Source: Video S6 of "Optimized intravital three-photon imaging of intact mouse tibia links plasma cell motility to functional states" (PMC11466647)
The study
The authors set up three-photon microscopy with a 1650 nm laser to film cells in the bone marrow of living, anaesthetised adult mice, and use it to follow B lineage cells.

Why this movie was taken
To compare the new method with standard two-photon imaging at the same marrow site. The mouse is CD19:tdRFP: B lineage cells (B cells and plasma cells) carry the red fluorescent protein tdRFP, shown in magenta. The bone over the site was mechanically thinned so that two-photon light could reach the marrow. One field is shown at a time: first two-photon (1100 nm, 80 MHz) for 60 min, then three-photon (1650 nm, 3 MHz) for another 60 min, each with a 3D image every 30 s. The volume is 400 × 400 × 30 µm. The printed clock (h:min:s) reads 0:00:00 at the start and 1:00:00 at the end, so it probably restarts for the second part. Scale bar in the frames 50 µm (the legend says 100 µm).

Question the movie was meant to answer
How do the labelled cells behave during each hour of imaging, and how do the two recordings compare?

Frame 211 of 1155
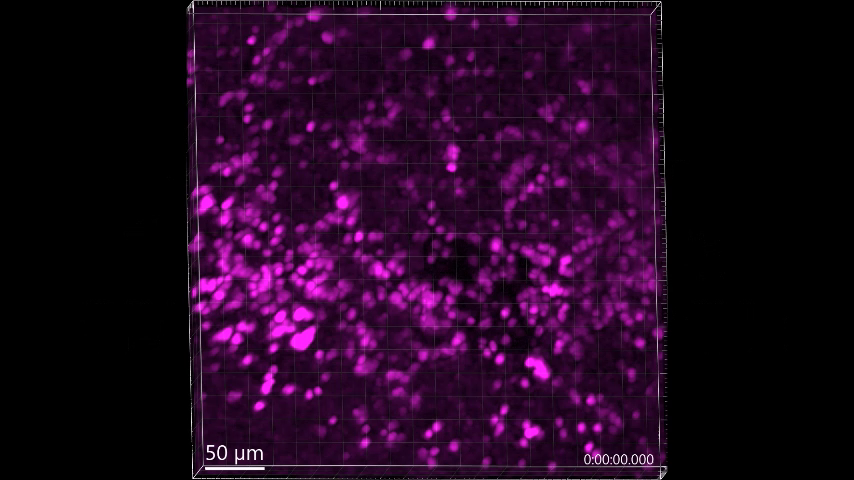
The bone marrow of the tibia makes B cells and also houses mature ones. In marrow generally, precursors develop among stromal cells that supply CXCL12 and IL-7, newly formed B cells leave through thin-walled sinusoids, mature B cells recirculate through the tissue, and long-lived plasma cells settle in survival niches. Here tdRFP marks the B lineage only, so the vessels, stroma and other blood-forming cells that fill the rest of the marrow are unseen.

At time zero, presumably the start of the two-photon hour, labelled cells are abundant but unevenly spread: they crowd into a broad band across the middle of the field and thin out above it. Most are small, rounded and dim, about 7–10 µm across, as expected for B cells. Fewer are larger and much brighter, and these are probably plasma cells, although the biggest, near 20 µm, could be touching cells merged by the projection. The nearly empty patches near the centre may be vessel lumens, unlabelled tissue or shadows from overlying bone or vessels.

One time point cannot show motility. The coming hour will test whether the small cells crawl while the bright ones stay put, and whether both behave alike under three-photon excitation.

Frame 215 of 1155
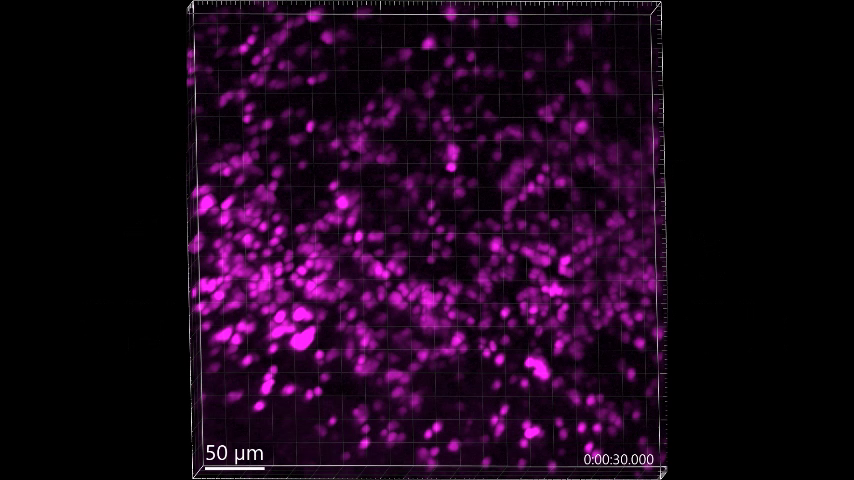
The B lineage cells essentially hold their positions over these 30 s. The bright, probable plasma cells are unchanged in place and outline, including the large cluster in the dense band and the bright pair above the centre, and most small cells around them can be matched one to one. This does not yet show that they are sessile: in other intravital work, marrow B cells crawl at only a few µm per minute, so one interval would carry them less than a cell diameter.

The diffuse signal between cells drops in one step across the whole field, which is too fast and uniform for cells leaving or losing tdRFP and is probably a change in imaging or processing. Many dim cells now stand out in the sparser marrow, so their appearance is not evidence of arrival.

One correction: the central empty patches no longer stand out from their surroundings, so their sharp edges at time zero were partly contrast against that haze and are weak evidence for vessel lumens.

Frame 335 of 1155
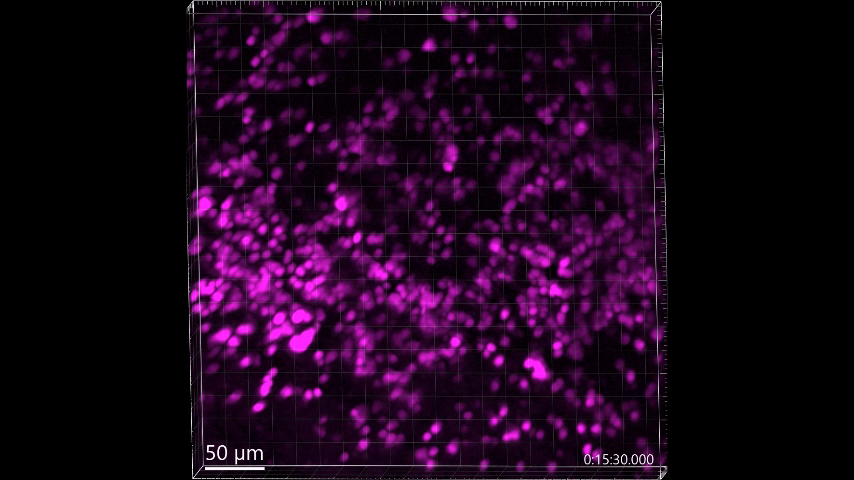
Most of the B lineage cells, dim as well as bright, are staying put. After 15 minutes more than 80% of them still have a cell within 2.5 µm of the starting place, once a shift of about 1 µm shared by the field is allowed for. The large cluster and the hooked group below the band keep their outlines; long-lived plasma cells are known to be sessile and clustered, unlike most other marrow plasma cells (PMC11186632), but position alone cannot prove identity. The small cells' stillness suggests that they too are retained, probably by adhesion to stroma.

A minority behave differently. Near the lower edge, a compact bright group gives way within about 2 min to separate cells, whose arrangement keeps changing until an elongated pair lies there. This fits local crawling, although cells may also leave or enter the 30 µm volume.

Two oblique streaks, each about 20–25 µm long and present at one time point only, cross the sparse marrow at 4.5 min and the margin of the band at 10.5 min while their neighbours stay sharp. Each is what a labelled cell moving quickly during one scan would leave, probably in an unlabelled vessel, though a scanning artefact cannot be excluded.

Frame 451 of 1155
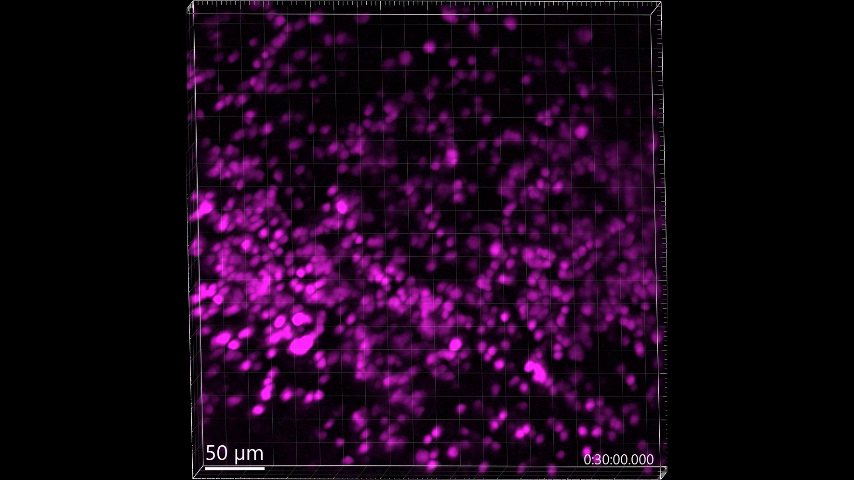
Retention still dominates after half an hour: about 80% of the labelled cells can be followed through the recording, with a median net displacement near 1 µm, and the large cluster and the hooked group keep their neighbours. Steady crawling at even 1 µm per minute would have carried a cell about 15 µm over this interval, so most cells are held or only jostle locally, probably by adhesion to stroma. Stillness caused by anaesthesia or imaging stress cannot be excluded.

One bright cell clearly breaks this rule. In the bright pair above the band, the rounder cell slides away from its partner from about 16 min, travels roughly 12 µm by 30 min and loses contact, while the partner stays. At just under 1 µm per minute this is slow crawling, and its dimming on the way suggests a change of depth as well.

The group near the lower edge also keeps rearranging. Its elongated pair becomes a compact cluster of about four cells from about 19.5 min; one bright member then vanishes within a single 30 s step, leaving a pair by 24 min. That is too abrupt for crawling in the image plane, so the cell probably left in depth. Several cells on the right of the band dim, and with the small late shift of the field focal drift is likelier than loss of tdRFP.

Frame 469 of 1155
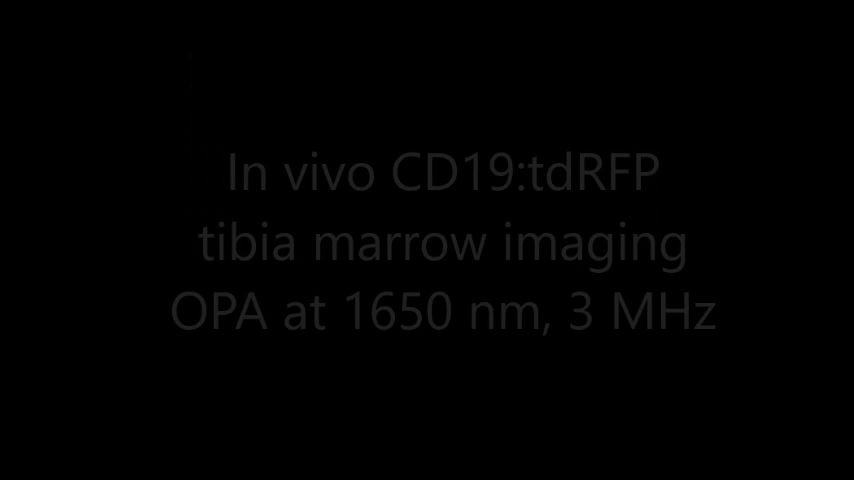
No new behaviour of the B lineage cells is visible here: the two-photon recording holds at 0:30:00 with every cell unchanged, then gives way to the title for the 1650 nm, 3 MHz three-photon recording. The loss of tdRFP signal is therefore an edit, not a response of the marrow.

One correction: I expected an hour of two-photon imaging, but the clock shown stops at 30 minutes, so the evidence for retention covers only that half hour.

The switch offers a useful test. If the large cluster and the hooked group are plasma cells held in survival niches, they should probably still be recognisable, while the shifting group near the lower edge may be rearranged. How much time separates the recordings is unknown, so cells cannot be tracked across the gap. Dim cells that appear or vanish may reflect different excitation or depth rather than migration.

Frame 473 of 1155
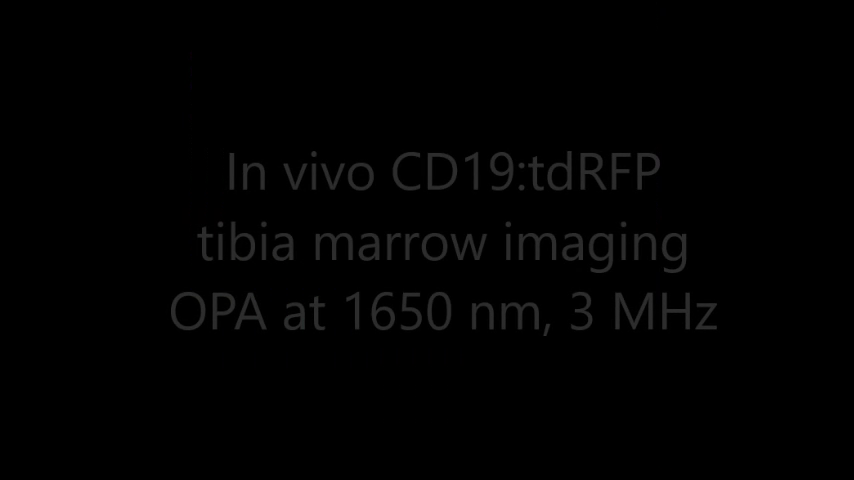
The B lineage cells are out of view throughout this interval: only the title for the three-photon recording brightens, so nothing can be said about their movement, survival or tdRFP content. The evidence for retention still rests on the two-photon half hour.

The comparison ahead can be made a little sharper. Three photons at 1650 nm and two at 1100 nm each add up to the energy of one photon near 550 nm, so both should excite tdRFP in roughly the same absorption band. Cells rich in tdRFP, including the probable plasma cells, should therefore stay among the brightest, although depth and scattering could alter the ranking. Three-photon excitation is also confined more tightly to the focus, so a darker background between cells would not by itself mean that B cells had left the marrow.

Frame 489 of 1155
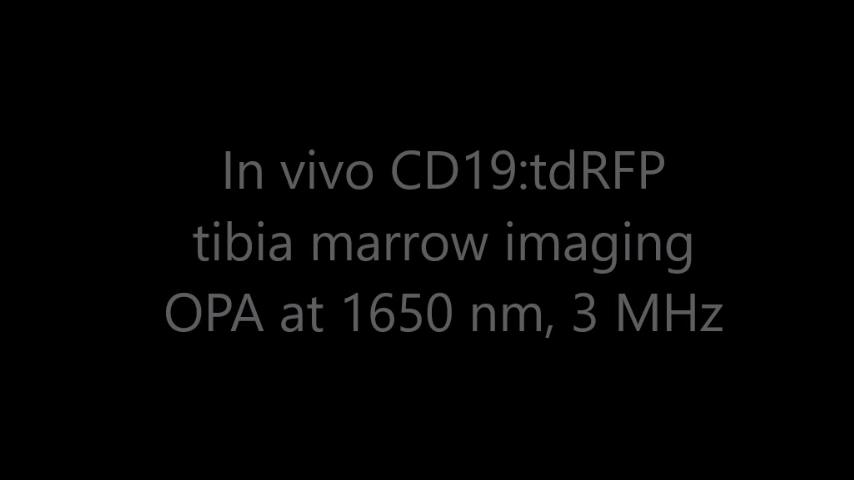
The B lineage cells remain out of view, because the title for the three-photon recording is still on screen. This interval therefore adds no evidence about their movement, survival or tdRFP content.

The coming recording can also be read as a test of whether the marrow tolerates the imaging. At 3 MHz each pulse can carry much more energy than at 80 MHz, so tissue stress could come from intense pulses at the focus as well as from water absorbing 1650 nm light and warming. If B lineage cells were harmed, they would probably round up, bleb, stop moving or lose tdRFP signal progressively. Continued local crawling by a few cells, among stably held neighbours, would argue against gross damage. Stillness alone would not settle it, since most cells were already still under two-photon imaging.

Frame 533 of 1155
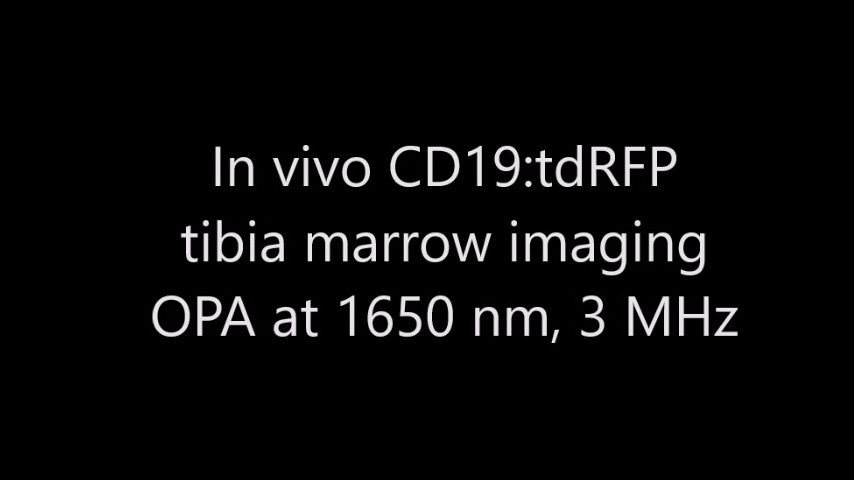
The B lineage cells stay out of view, because the title for the three-photon recording is still on screen, so this interval says nothing about their movement, survival or tdRFP content. What is known about this marrow remains the two-photon half hour: most cells held in place, with a small group near the lower edge that kept rearranging.

When the cells return, their first arrangement will show only whether the same niches are still occupied. Whether they are behaving normally has to be judged from change within the three-photon recording itself, because the tissue's history during the gap is unknown.

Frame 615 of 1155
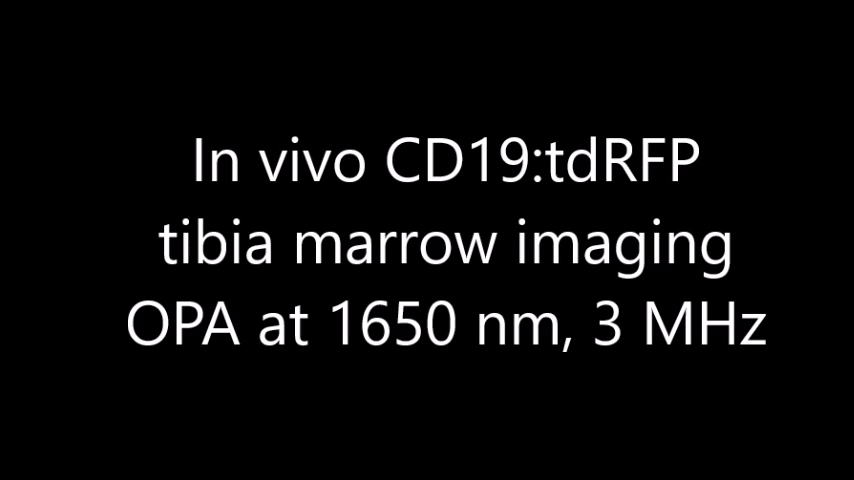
The B lineage cells are still out of view behind the title for the three-photon recording, so this interval adds nothing about their movement, survival or tdRFP content.

One point about the label will matter when they return. In mice of this kind, CD19-driven Cre usually switches on tdRFP permanently from a separate locus. If that holds here, plasma cells stay labelled even after they lower CD19, and brightness reports how much tdRFP a cell has accumulated, not how much CD19 it carries now. Large, secretory plasma cells could therefore be bright, which fits the earlier tentative identification but does not prove it. It also means that a cell dimming within minutes in the next recording would more likely be bleaching, changing depth or being damaged than changing its identity.

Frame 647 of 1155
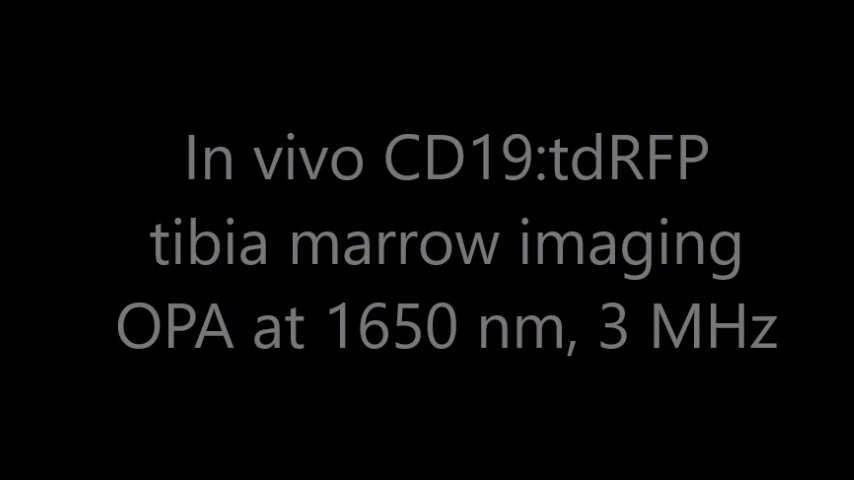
The B lineage cells are still out of view: the title for the three-photon recording is only fading out, so this interval shows nothing new about their movement, survival or tdRFP content.

The clock on the first three-photon image will affect how the cells can be read. The two-photon part stopped at 0:30:00 and the movie is said to end at 1:00:00, so the clock may either restart or simply run on. If it restarts at zero, the three-photon recording could follow the cells for a full hour, long enough to separate firm retention from very slow crawling better than the first half hour did. If it runs on from 0:30:00, both methods sample the cells for equal times, and their motility can be compared more directly. Even then, a continuous clock would not prove that the cells were imaged without a pause.

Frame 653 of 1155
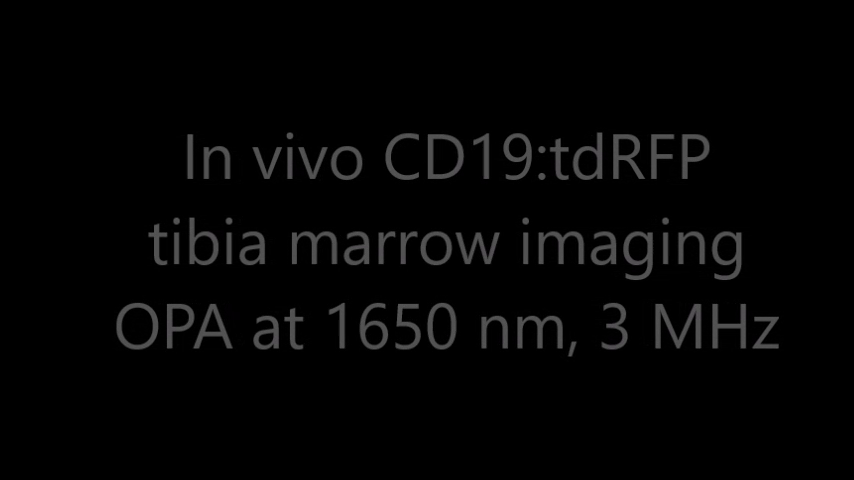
The B lineage cells are still out of view: the title for the three-photon recording only fades further, so this interval adds nothing about their movement, survival or tdRFP content, and the evidence for retention still comes from the two-photon half hour alone.

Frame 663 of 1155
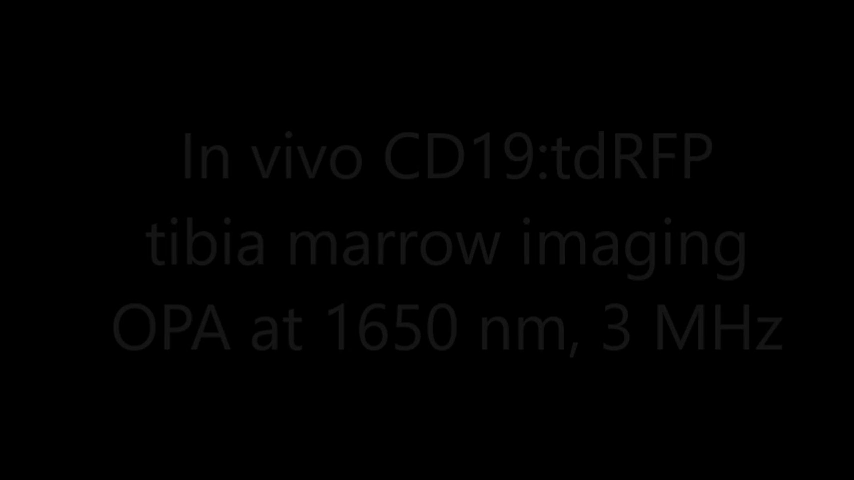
The B lineage cells remain out of view while the last of the three-photon title fades, with no tdRFP signal showing through even when the frame is brightened, so this interval adds nothing about their movement or survival. The darkness is an edit and carries no information about the marrow. The reading therefore stands as before: over the two-photon half hour most labelled cells were held in place, and whether that retention, and the local rearrangement near the lower edge, also occurs under three-photon excitation is still untested.

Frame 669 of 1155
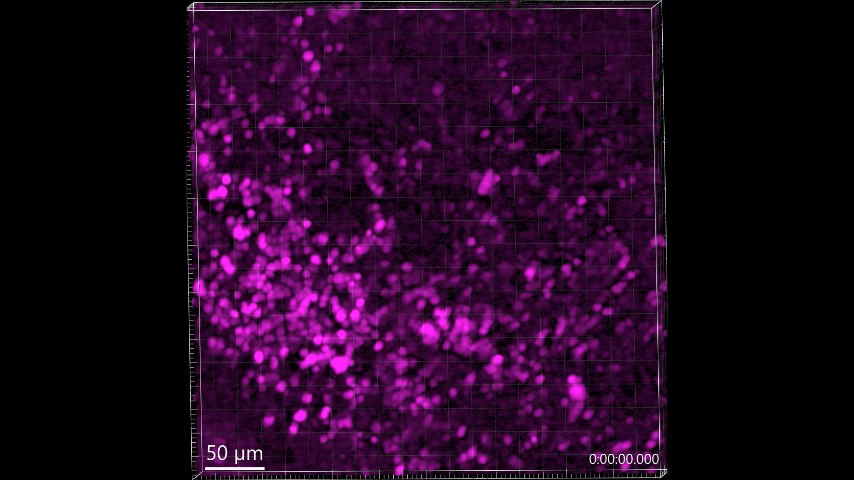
The B lineage cells are back in view, and the marrow again holds a dense, uneven population: rounded cells about 8–10 µm across pack one side of the band, with sparser cells continuing across it and few above. A lobed bright body below the packed cells, a curved bright group and an elongated bright body above the centre lie where the large cluster, the hooked group and the bright pair of the two-photon half hour should be if the whole field had shifted by about 38 µm. One common offset for these landmarks and much of the surrounding pattern means that many cells have probably kept their places across the gap, as expected for retained cells, but the match is by position and shape, not by tracking. A bright cluster within the band, by contrast, lies where the two-photon image showed only moderately bright cells.

Many touching cells in the crowd show separate outlines, so it is mostly many small, B-cell-sized cells rather than a few large ones. No widespread loss of cells is evident at the start of the three-photon recording. The clock restarts at 0:00:00, which settles that question but leaves the length of the gap unknown. Motility and tolerance must be judged from what follows.

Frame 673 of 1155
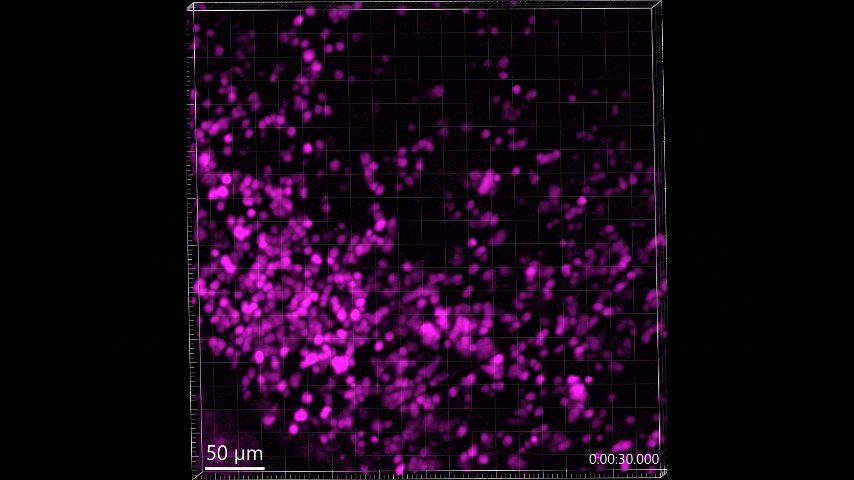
The B lineage cells hold their positions over the first 30 s of three-photon imaging. The elongated bright body above the band keeps its outline and the small cell at its side, and a curved chain of rounded cells about 30 µm long stays intact farther along the same sparse marrow, so no rounding up, blebbing or scattering greets the new excitation. Half a minute is too short to establish retention or tolerance. The chain suggests cells lined up along an unlabelled structure, perhaps a vessel wall or a stromal process, though the projection could align cells at different depths.

The diffuse signal between cells falls in one step across nearly the whole field, exposing dim cells that were mostly already faintly present. The same drop occurred at the start of the two-photon recording, which strengthens the case for processing of the first time point over a marrow response. The sparse area above the band remains poor in labelled cells, but this alone does not identify a vessel lumen.

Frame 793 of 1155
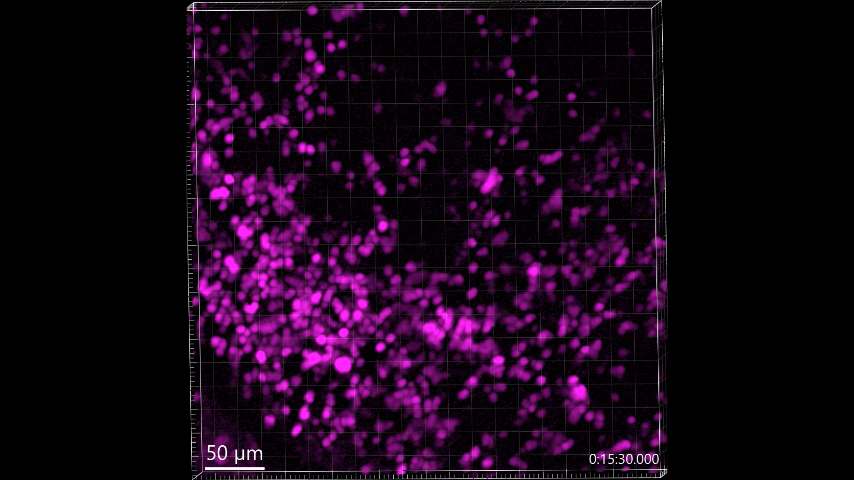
The B lineage cells mostly stay in their niches during 15 minutes of three-photon imaging. The bright cells are the steadiest: about 84% can be followed throughout, against about 63% of the dim ones, and followed cells shift only about 1 µm once a movement of about 2 µm shared by the field is removed. Fewer dim cells can be followed than under two-photon excitation over the same time, but they were already harder to match within the first minute, so weaker detection may explain part of this. Retention fits adhesion to stroma, although anaesthesia is common to both recordings.

Within this stable framework, cells jostle locally. The curved chain parts into two groups while its members stay nearby, so it is not a rigid unit. Below the packed region, an elongated neighbour that touched the lobed bright body draws away or dims by 14 min, leaving a compact profile about 14 µm across. A small bright cell above it dims partly at about 3–4 min and recovers in place, which suggests a small movement in depth.

At 2.5 min a streak about 35 µm long appears for one time point along the edge of the sparse marrow while neighbours stay sharp, probably a fast cell moving during the scan, perhaps in a vessel. There is no widespread rounding or blebbing, which argues against gross damage so far.

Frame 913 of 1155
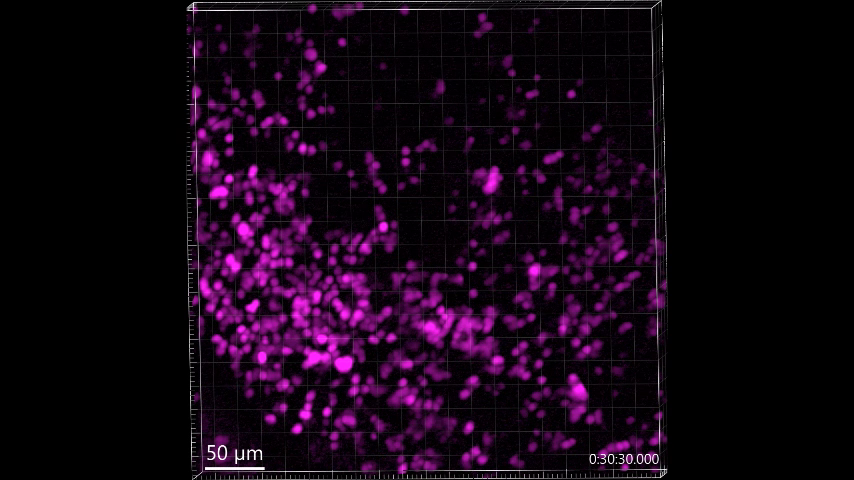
The elongated bright body, the bright cluster in the band and most other bright B lineage cells are still held in place after 30 minutes of three-photon imaging, now matching the length of the two-photon recording. About three quarters of the bright cells can still be followed, close to the two-photon figure, but only about half of the dim ones can, against three quarters before. The cells that can be followed have moved only about 2 µm, so retention of the bright cells looks alike under both excitations, whereas the small, dim cells turn over more or are detected less well here.

Local movement continues inside this framework. The small bright cell above the compact round body shrinks in profile from about 18 min, is still visible at 20.5 min and fades away between 21 and 30 min, so it probably moved out in depth, although its death cannot be excluded. The round body's outline changes slightly, with a shallow notch from about 23 min, but its projected area hardly changes, so there is no sign that it shrinks or breaks up. In the cluster within the band, cells come to border a small dark gap, perhaps left by a labelled cell or occupied by an unlabelled one.

Many cells fade or drop out, and the number of brightly labelled spots falls by about 40% from the start. Cells that can be followed keep most of their brightness, so focal drift or movement in depth is likelier than general bleaching.

